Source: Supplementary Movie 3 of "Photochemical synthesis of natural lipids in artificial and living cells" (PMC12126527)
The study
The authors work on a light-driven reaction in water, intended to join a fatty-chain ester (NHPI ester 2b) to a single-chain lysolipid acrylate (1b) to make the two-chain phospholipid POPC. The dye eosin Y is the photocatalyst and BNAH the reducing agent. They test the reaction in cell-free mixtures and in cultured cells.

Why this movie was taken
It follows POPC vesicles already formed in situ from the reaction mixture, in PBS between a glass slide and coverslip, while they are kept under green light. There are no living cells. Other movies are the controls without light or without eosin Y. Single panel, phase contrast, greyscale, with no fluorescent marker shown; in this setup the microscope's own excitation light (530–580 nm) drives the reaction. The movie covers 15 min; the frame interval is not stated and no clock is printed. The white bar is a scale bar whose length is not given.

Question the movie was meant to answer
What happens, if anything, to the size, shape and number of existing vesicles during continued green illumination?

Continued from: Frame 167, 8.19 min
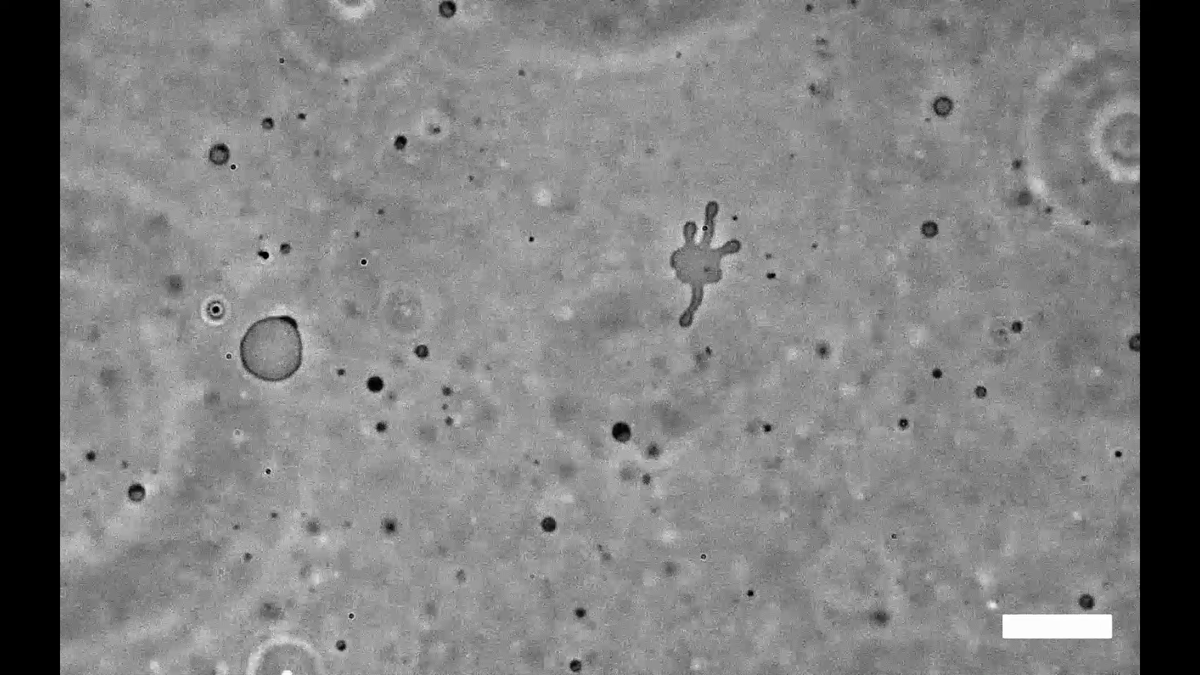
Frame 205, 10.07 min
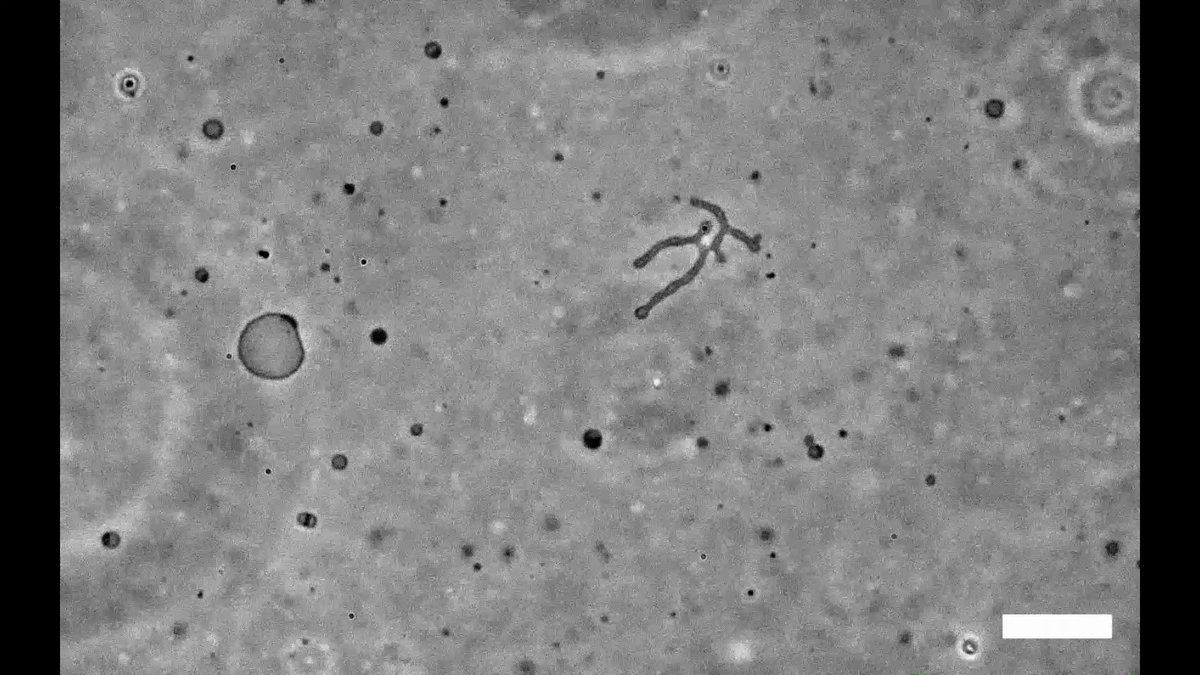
The fingered vesicle has crossed from a body with fingers to a branched network of narrow tubes, and it did so abruptly. At 8.24 min it still has a broad body, tapering into a lengthened lower finger; three seconds later, at 8.29 min, the body is gone and its membrane is drawn out into the arms around a small junction. The slower phase that follows mainly swings and trades length between arms. By 10.07 min roughly five connected branches, two of them long, have more than twice the earlier summed finger length. No piece is seen to detach, so the body membrane most likely flowed into the tubes.

The speed tells about the body's shape. A spherical body of that width would have had to lose more than half of the vesicle's water within three seconds, with no rupture seen. The outline covers about the same projected area before and after, as expected if the body was already a thin, flattened core about as thick as its arms. Starfish-shaped polymer vesicles are built this way, with a flat core and cylindrical arms (PMC10276845). The area-to-volume ratio or preferred curvature had probably passed a point where the core was no longer favoured. POPC insertion could do this, but the old core can supply the tubes, so net growth is not shown here.

The round vesicle stays slack, keeps its cap and widens by another 3%, so general water loss is not an obvious cause.

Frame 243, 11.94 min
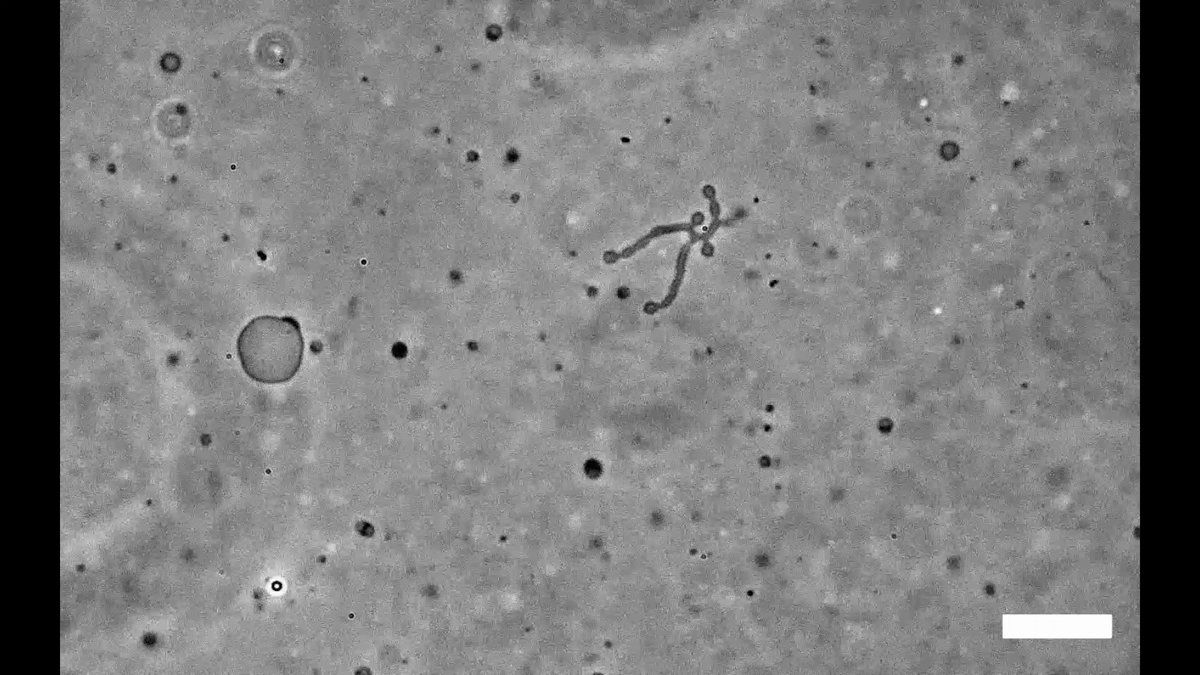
The branched vesicle stays tubular: for nearly two minutes no rounded body re-forms, whereas its earlier finger patterns kept reversing. With so much membrane for its enclosed water, the thin-tube state now appears to be the favoured shape, at least on this timescale. Its arms remain joined at a small junction and mostly bend and pivot. One long arm ends roughly a quarter longer while the other curves and shortens slightly, and a short knob reappears beside the junction by 11.30 min. Lipid and water are probably still passing through the junction. The arm opposite the long ones blurs and looks shorter after 11.30 min, but may simply have tilted out of focus; the summed length stays level, so no new POPC can be read from it. Bulbous tips stay attached, without pinching off.

The round vesicle briefly elongates near 11.00 min, then recovers its rounder shape and its cap, and ends 3% wider, about 30% above its starting diameter. A dense body ends beside it without visible fusion. The two vesicles thus differ: one keeps enlarging without tubes while the other keeps its tubes without measurable enlargement, perhaps because their layering or lipid supply differs.

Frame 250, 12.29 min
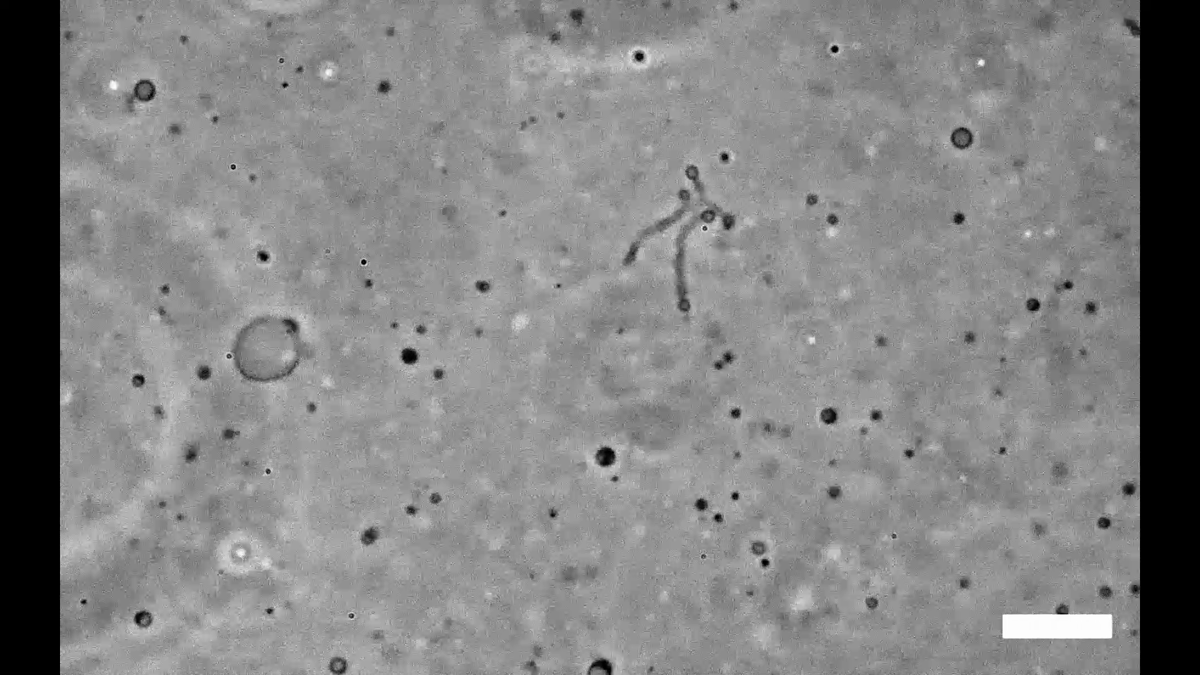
The branched vesicle stays in its tubular state, and over these 21 seconds its arms mainly bend and pivot about the shared junction. The lower long arm straightens from its hook and swings toward the junction's axis by about 12.14 min, while the other long arm ends slightly shorter, though its tip has lost focus and may be tilted. The arm opposite them, which had faded, returns with a distinct terminal knob by 12.19 min. This supports tilting over retraction, so its earlier apparent shortening should not be counted as membrane loss. The knobs near the junction persist, no rounded body re-forms and nothing pinches off. Thermal bending of flexible tubes probably explains most of this, with no measurable gain from new POPC.

The round vesicle flexes between rounded and slightly egg-shaped outlines, keeping its size and cap, so it remains slack without tubulating. Dense bodies pass along its rim and move away, again without visible fusion or lipid delivery.

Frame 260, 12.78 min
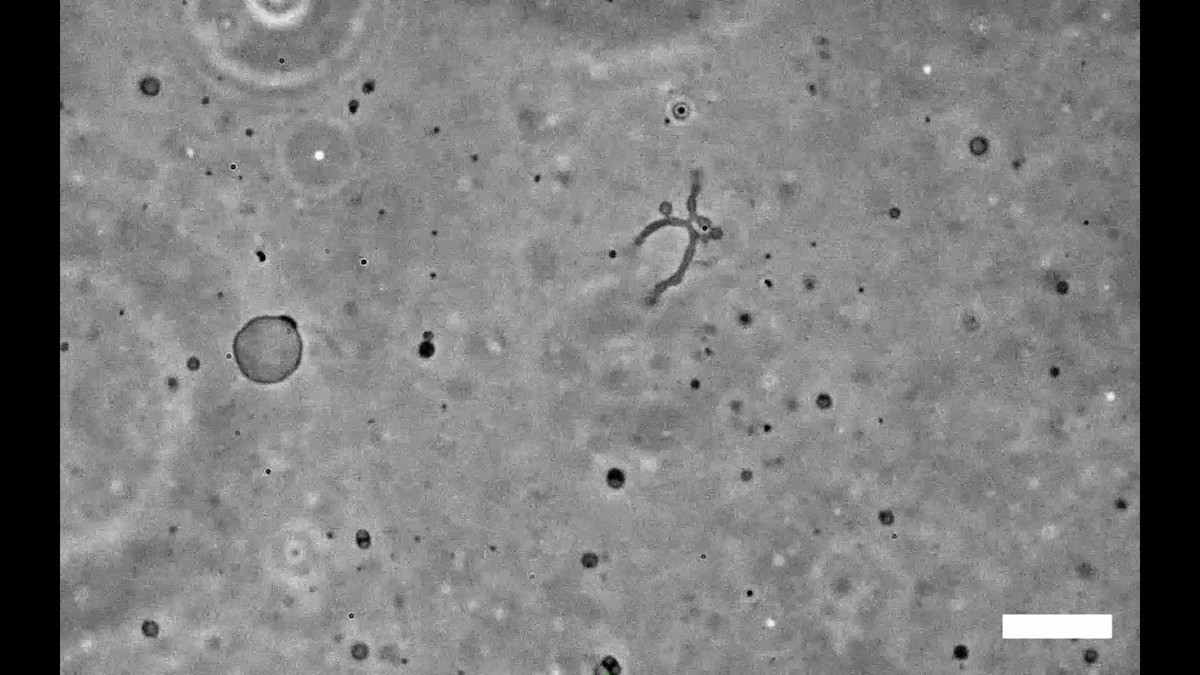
The branched vesicle remains a flexible tubular network, and its arms still bend far more than they change in amount. The lower long arm hooks sharply near its tip at about 12.63 min and straightens within roughly three seconds, so its bilayer bends easily, probably under thermal motion and local flow. The other long arm bows into an arch and looks shorter by 12.78 min, while the opposite arm looks somewhat longer and pinched along its length. Lipid and water may be moving between them through the junction, but tilting could produce the same lengths, so no new POPC can be measured. The knob near the junction now sits beside the arched arm, apparently still attached.

A dense particle appears at the arched arm's tip at 12.68 min and then lies just beyond it. No neck is seen breaking, so it more likely drifted in than budded off.

The round vesicle becomes briefly egg-shaped near 12.53 min, then rounder, with its cap and size unchanged; it is still slack and untubulated.

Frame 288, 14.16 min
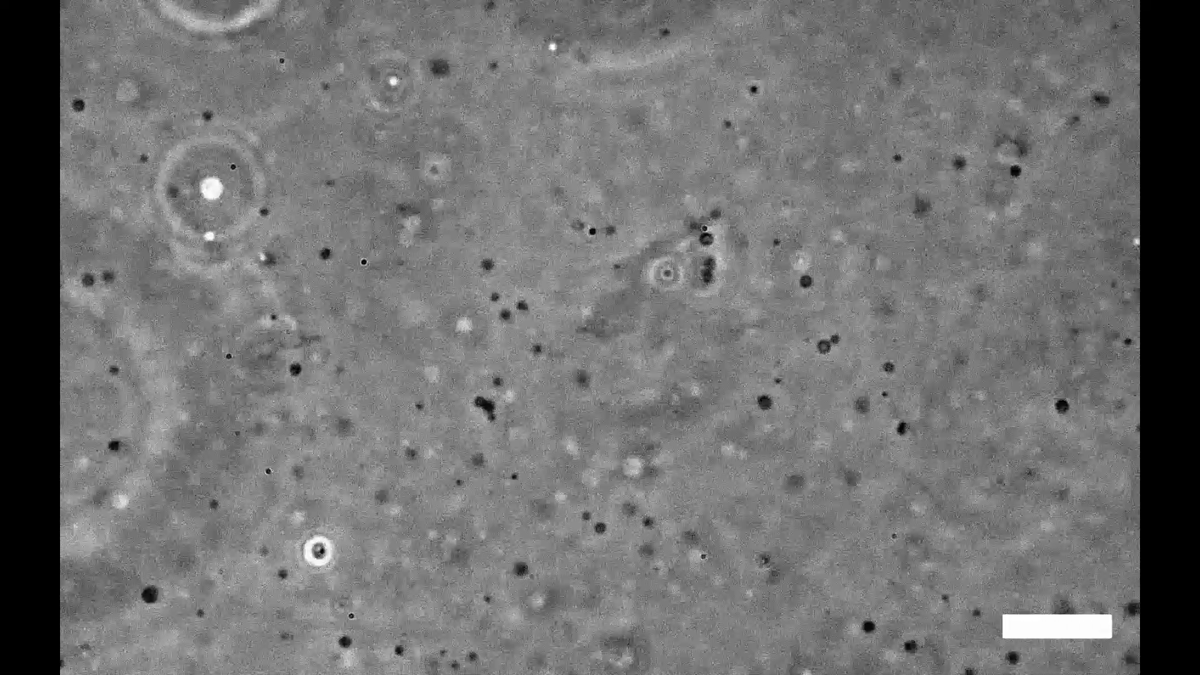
The branched vesicle stays a flexible, connected tubular network as long as it can be followed, until 14.11 min. Its two long arms straighten and splay by 13.22 min; one then bows into an arch while the other ends looking shorter, with several knobs crowded at the junction. Lipid and water could be draining from the shorter arm into those knobs, but tilting would look the same, so no gain from new POPC can be read. Near 14.06 min the arched arm carries a row of beads at its end, so bulges and necks can form along a tube.

The round vesicle flexes into an egg shape and keeps its cap. It is about a third wider than at the start, and any further widening over this minute is within the blur. A dense body lies beside the cap at 13.72 min, with no fusion resolved.

From about 13.8 min the round vesicle turns soft and sharp by turns. It and the network are both still recognisable at 14.11 min, and both are lost in a single three-second step by 14.16 min, while different small bodies become sharp. This fits a focus shift better than two simultaneous ruptures, though rupture cannot be excluded. The dense beads at the branched vesicle's site may be knobs or drifting particles, so they are not evidence of fragmentation or division.

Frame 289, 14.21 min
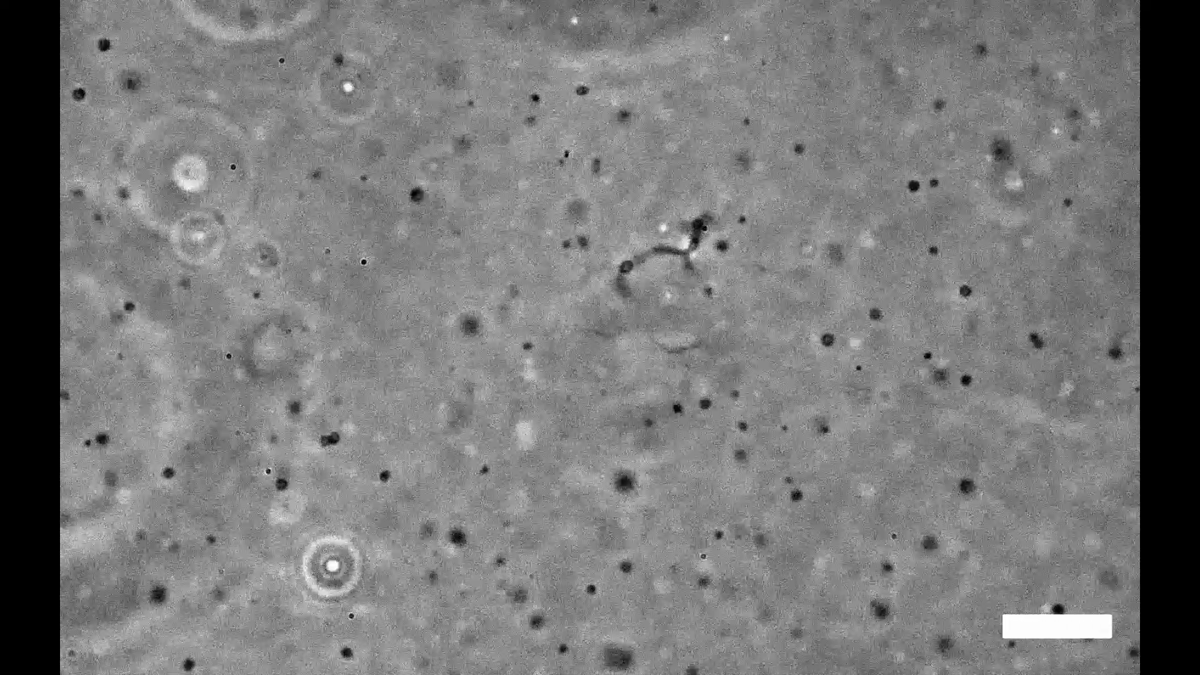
The branched vesicle is still a connected tubular network: about three seconds after it was lost from view, an arched tube is sharp again at its site, joining a dense knob at one end to a cluster of knobs near the junction. A network that had burst would hardly rebuild such a tube this quickly, so the fade was mainly a loss of focus, and simultaneous rupture is now much less likely. Many particles change their ring patterns over the same interval, so the whole focal plane has moved.

Only part of the network is in focus, with a faint curved outline below the tube that may be another out-of-focus portion. Its total membrane, and any new POPC, therefore cannot be measured. The separate beads nearby are not evidence of division.

A blurred, rounded outline with one darker edge, well to the side of the network, may be the round vesicle, but its size and cap cannot be judged.

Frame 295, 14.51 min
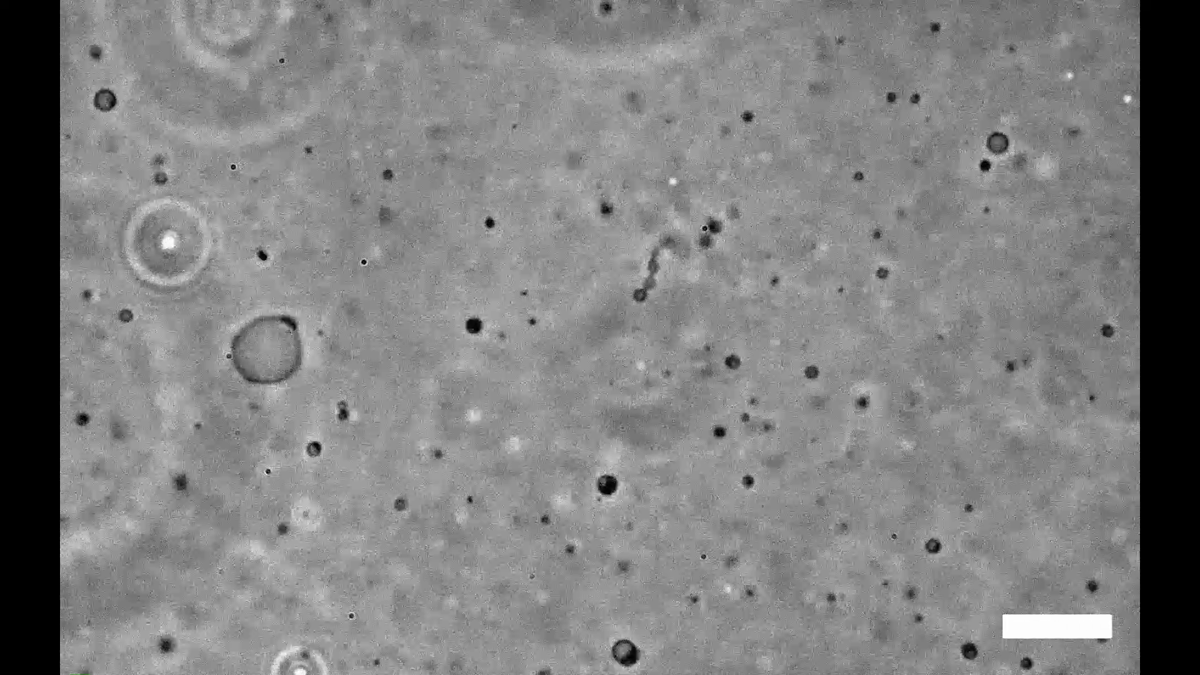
The round vesicle is intact, which settles the question left by its fade: it half returns by 14.36 min, blurs again, then is sharp at 14.51 min with a closed rim, a dense cap and a slightly squarish outline. A burst vesicle would not recover all of these features, so its rupture can now be set aside, and the fade was a focus change. It is still about 30% wider than at the start, so its enlargement has been kept. It remains slack and has grown no tubes, so tubulation is still not shared by every vesicle.

The branched vesicle survives as a tube with knobs, but its visible arm now looks like a string of beads, bending from nearly straight at 14.36 min to a hook ending in a knob. Beading suggests that the membrane alternates between swellings and narrow necks, as in pearling, which is known in other lipid tubes when outward curvature or tension rises. POPC entering the outer leaflet could cause this, though that is a guess. The gap between the arm and the knob cluster may be an out-of-focus link, so division is not shown, and total membrane cannot be measured. At 14.46 min a thin, wavy thread lies below the network without a visible join; it may be a separate lipid tube or a fibre in this deeper or shallower plane.

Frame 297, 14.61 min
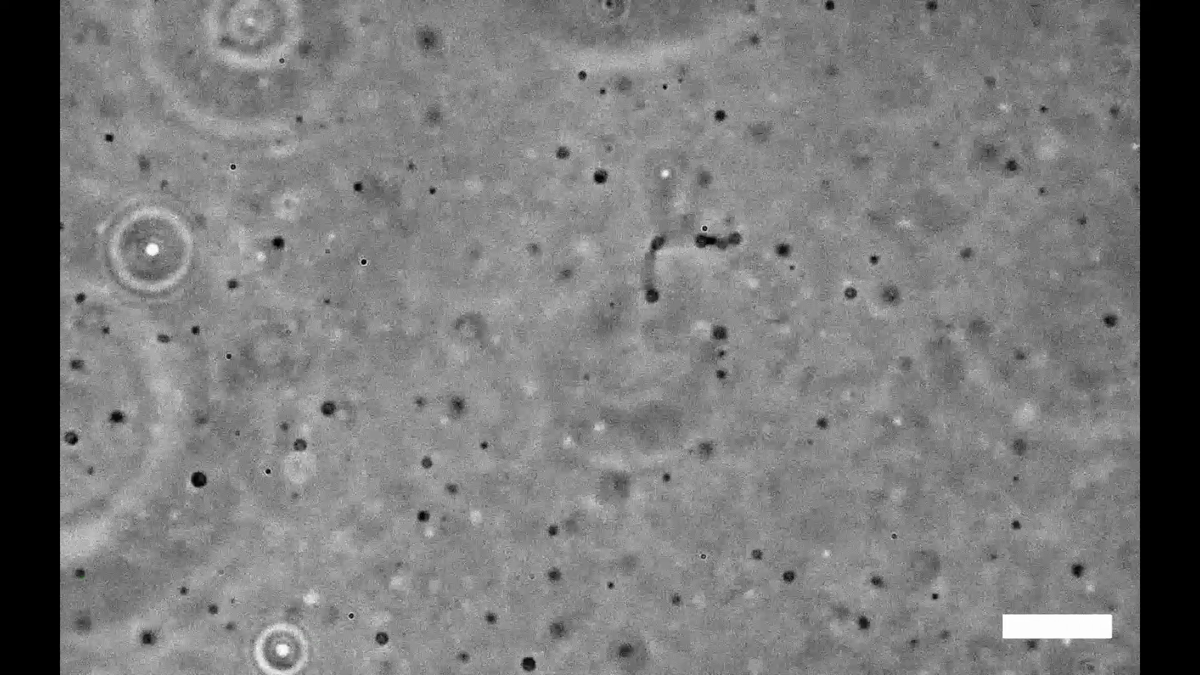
The branched vesicle is still one connected tubular network, and the gap seen between its arm and knob cluster is now bridged. By 14.61 min a continuous, bent tube runs from a terminal knob, round a sharp corner with its own knob, into the row of knobs at the junction. This supports an out-of-focus link over division, so lipid and water can probably still pass between the parts. The stretches between knobs now look smoother than the beaded arm at 14.51 min, so my pearling reading was too strong: the beading was either reversible or partly a focus effect. A faint band beyond the corner may be another arm out of focus, and three beads in a line nearby cannot be assigned to the network, so total membrane and new POPC remain unmeasurable.

The round vesicle keeps its size and cap at 14.56 min while its rim softens, then is lost by 14.61 min. Other bodies change focus at the same time, so another focus shift is likelier than rupture, although rupture is not excluded.

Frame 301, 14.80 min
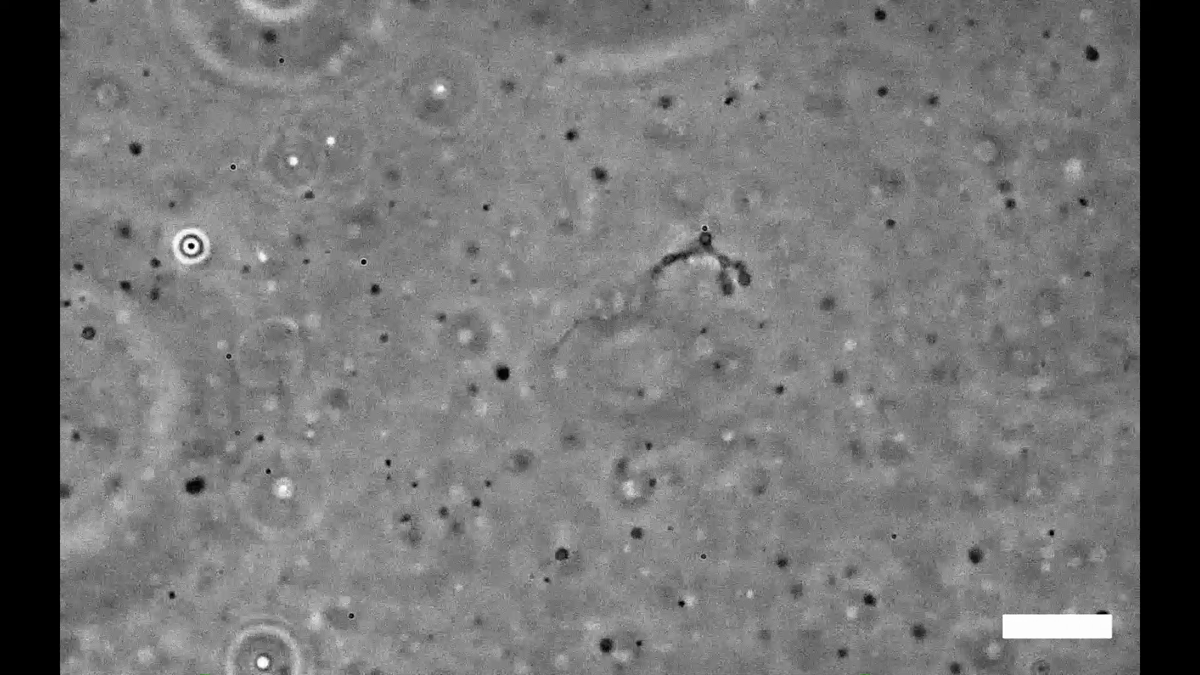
The branched vesicle is still a connected tubular network. After breaking up into separate dense pieces at 14.70 min, it returns within about six seconds as a continuous arch with a knob at its apex and a fork of two short, knobbed arms. The pieces were therefore in-focus parts of one network, not fragments.

From the other end of the arch, a faint, beaded thread runs on for about the arch's own length. It could be a slender extension of the same bilayer, which would hold much membrane for little water. However, similar thin threads lie free of the network on both sides of it at 14.66 min, so a separate thread passing behind the arch is at least as likely. Such threads are either very thin lipid tubes or fibres. This one therefore cannot be counted as part of the vesicle's membrane, nor as new POPC.

A faint closed outline, brighter along one edge, persists from 14.65 min at the round vesicle's place. It is probably that vesicle out of focus, making rupture less likely, though its cap and slackness cannot be judged.

